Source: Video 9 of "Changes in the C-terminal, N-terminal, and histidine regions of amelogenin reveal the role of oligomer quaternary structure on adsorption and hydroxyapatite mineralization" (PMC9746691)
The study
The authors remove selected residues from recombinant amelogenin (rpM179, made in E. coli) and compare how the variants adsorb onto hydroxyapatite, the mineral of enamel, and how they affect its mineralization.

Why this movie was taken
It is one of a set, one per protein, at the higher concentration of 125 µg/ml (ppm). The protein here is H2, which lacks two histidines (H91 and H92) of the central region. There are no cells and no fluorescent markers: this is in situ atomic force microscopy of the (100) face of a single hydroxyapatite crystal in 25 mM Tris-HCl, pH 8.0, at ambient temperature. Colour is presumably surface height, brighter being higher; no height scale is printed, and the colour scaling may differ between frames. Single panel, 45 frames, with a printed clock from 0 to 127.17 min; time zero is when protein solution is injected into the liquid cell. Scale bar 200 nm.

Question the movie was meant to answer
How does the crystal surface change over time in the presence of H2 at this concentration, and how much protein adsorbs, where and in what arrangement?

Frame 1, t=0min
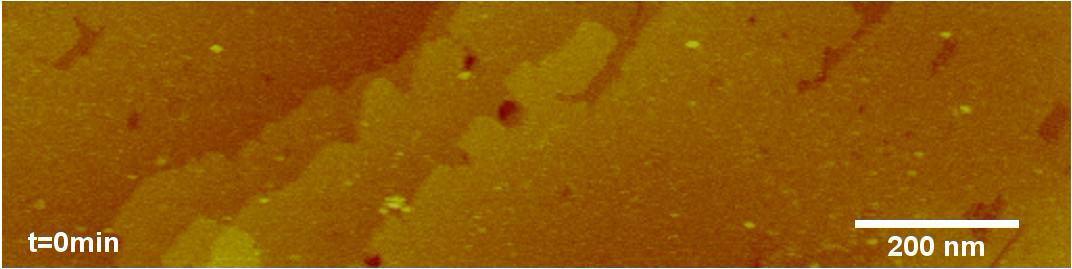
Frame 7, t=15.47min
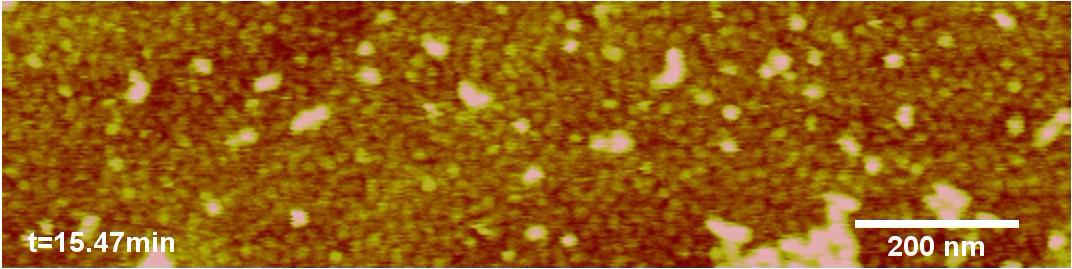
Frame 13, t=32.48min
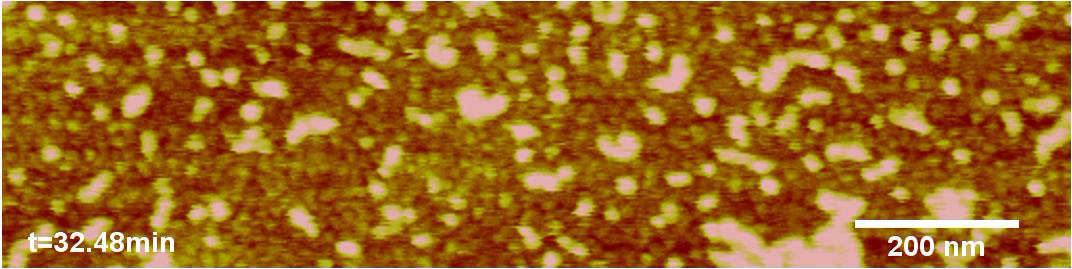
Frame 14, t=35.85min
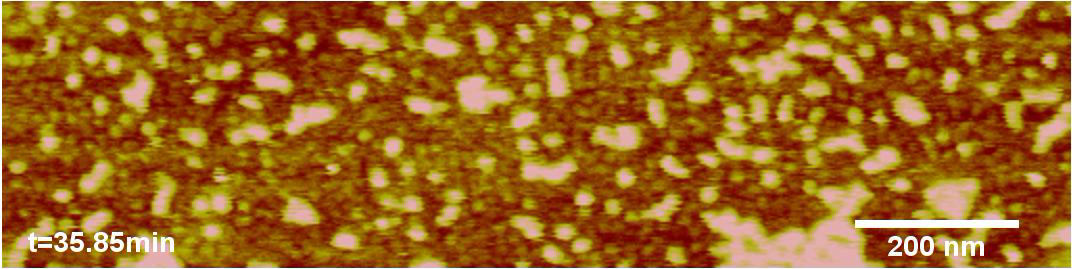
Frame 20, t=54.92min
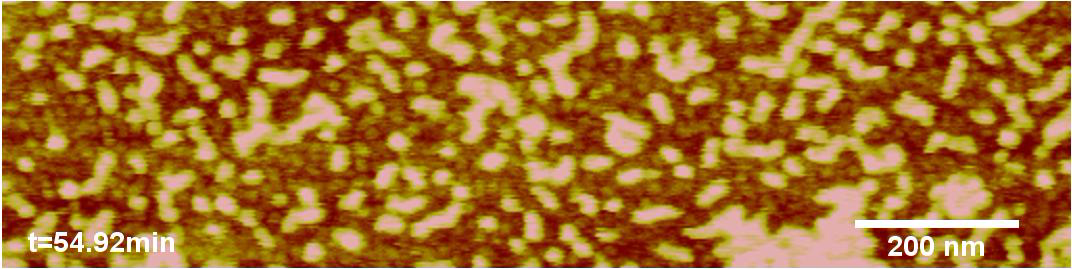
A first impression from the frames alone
H2 lands as coarse particles, and the carpet becomes finer within minutes. In the 1.90 min scan, rows next to still-bare crystal carry coarse, well-separated, relatively high particles and lumps. Rows farther from the front are denser and finer. By 4.43 min the whole carpet is fine-grained, with only a few tall objects. If the bare end was scanned first, distance from the front is a time axis of tens of seconds. Larger assemblies may then arrive and spread or shed oligomers onto apatite. Amelogenin nanospheres are known from other work to be able to disassemble on surfaces. Streaks at the front suggest the first particles are loosely held. Alternatives are that isolated particles look larger because the tip traces their full sides, or that row levelling against bare crystal exaggerates their height.

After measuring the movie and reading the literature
Protein carpet looks finer mainly as gaps close
The first enamel-protein particles to land look bigger than the later carpet probably mostly because crowding stops the microscope tip reaching down between them; whether the particles also shrink slightly could not be tested in this movie.

What could not be tested comes first. To know whether H2 particles shrink after landing at 125 ppm, one must follow them from 1.90 to 4.43 min. Only 59 of 452 could be matched, against 26 of 386 by chance, so this movie does not settle the cause.

The description itself is right. Protein arrives during one scan: the bottom rows still show bare crystal and its terraces, so the scan ran upward and distance from the front is roughly time. Near the front particles are separate and prominent. Farther away there are more grains (about 1500 to 2580 per square micron) with less relief (about 66 to 40 colour units), and at 4.43 min relief is 31-36 everywhere. Step contrast and the printed 15 nm scale argue against colour rescaling.

I favour crowding as the main cause. A tip traces the full side of a lone particle but only the top of one in a crowd. Simulated particles that never change, packed more densely, lose relief and roughness much as in the movie, although this needs a tip blunter than stated. With the same protein at 15.6 ppm, filling is slow enough to follow. The carpet again becomes fine (relief 60 to 36), yet early followed particles keep their height: 227 of 291 with ratio 1.07, then 270 of 399 with ratio 0.97. SEKR behaves alike (250 of 327, 1.07; 446 of 480, 0.98). Imposed shrinkage is detected.

Several results point the other way. Particles beside gaps in the 1.90 min frame fall from 76 to 63 units, and the simulation does not give such a fall. At 15.6 ppm, gap-side heights are steady to frame 8 but lower at frames 12 and 24, and followed particles later lose 7-10% of apparent height per interval. Closing gaps could cause the last, as the reference floor rises, but I cannot separate the two. Smaller late arrivals, tip blunting or modest settling remain possible.

Landing particles are about 6-8 nm high by colour, versus 2.6 nm published for H2 at low concentration; either is far below the 430 nm nanospheres in solution. The paper offers disassembly and/or ready-made oligomers in the text, and ready-made oligomers in the supplement. Disassembly before contact would be invisible here. The same frame is already printed in Fig. S3C as partial first-layer coverage. The claim is therefore limited: the gradient is real, crowding probably explains most of it, and spreading on the crystal is not shown.

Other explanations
1. Assemblies land, then spread or shed oligomers (first reader). For: frame 2 gap-matched drop of about 17%, not reproduced by the packing simulation; later apparent losses in Video 3; main text proposes nanosphere disassembly. Against: no early loss in followed H2 or SEKR particles at 2.5 min spacing; none of the front particles approaches the 430 nm DLS size. Faster settling would be missed. About 15%, mostly as a partial contribution.
2. Later arrivals are smaller. Fits the gap-matched drop with no particle changing. Early Video 3 heights stay level while counts rise, against. About 10%.
3. Row levelling or colour rescaling. Same-line and peak-to-gap measures still show the gradient; fixed 15 nm scale. About 5%.
4. Tip blunting by picked-up protein during the scan: would lower relief and is not excluded; it is part of the tip explanation.
Streaks as loose binding: untested; also seen in SEKR frame 2, and tip contamination or injection disturbance fit equally.

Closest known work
PMC9746691, opened: nearest and the only paper opened. Same frame and data; reports filling from isolated oligomers to monolayer, tip-size correction, and disassembly or pre-existing oligomers. Left as new here: the quantified gradient within the 1.90 min scan and particle following, which amount to a caution about reading grain size, not a new biological result.
PMC3184955, not opened (search opening only): amelogenin nanosphere structure.
PMC5105056, not opened (search opening only): AFM tip size affects images.
Tarasevich 2009, Tao 2015 and Tao 2019 (cited for disassembly) not found by search and not read.

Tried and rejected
Main frame 2 to 3 following: 59 of 452 against 26 of 386 by chance; too few to use. My first draft called this below chance; the matched null corrects that. Wrong-offset matches in other pairs: 13 of 45, 51 of 347, 59 of 279, 96 of 417, so some true-offset matches are chance too, and their ratios also lie near 1. Video 3 frame 2 to 3: 33 of 49, ratio 1.13, against 13 of 45 by chance; weak. Debris as a height standard: 2 of 10 matched (0.54), unusable and, if real, unfavourable. First simulation gave less relief loss than the movie. Gap-matching in simulation did not reproduce the frame 2 drop (whose second half crashed and was rerun). A check returned nothing. Gap-matched widths were unreliable; volumes not attempted because of tip broadening.

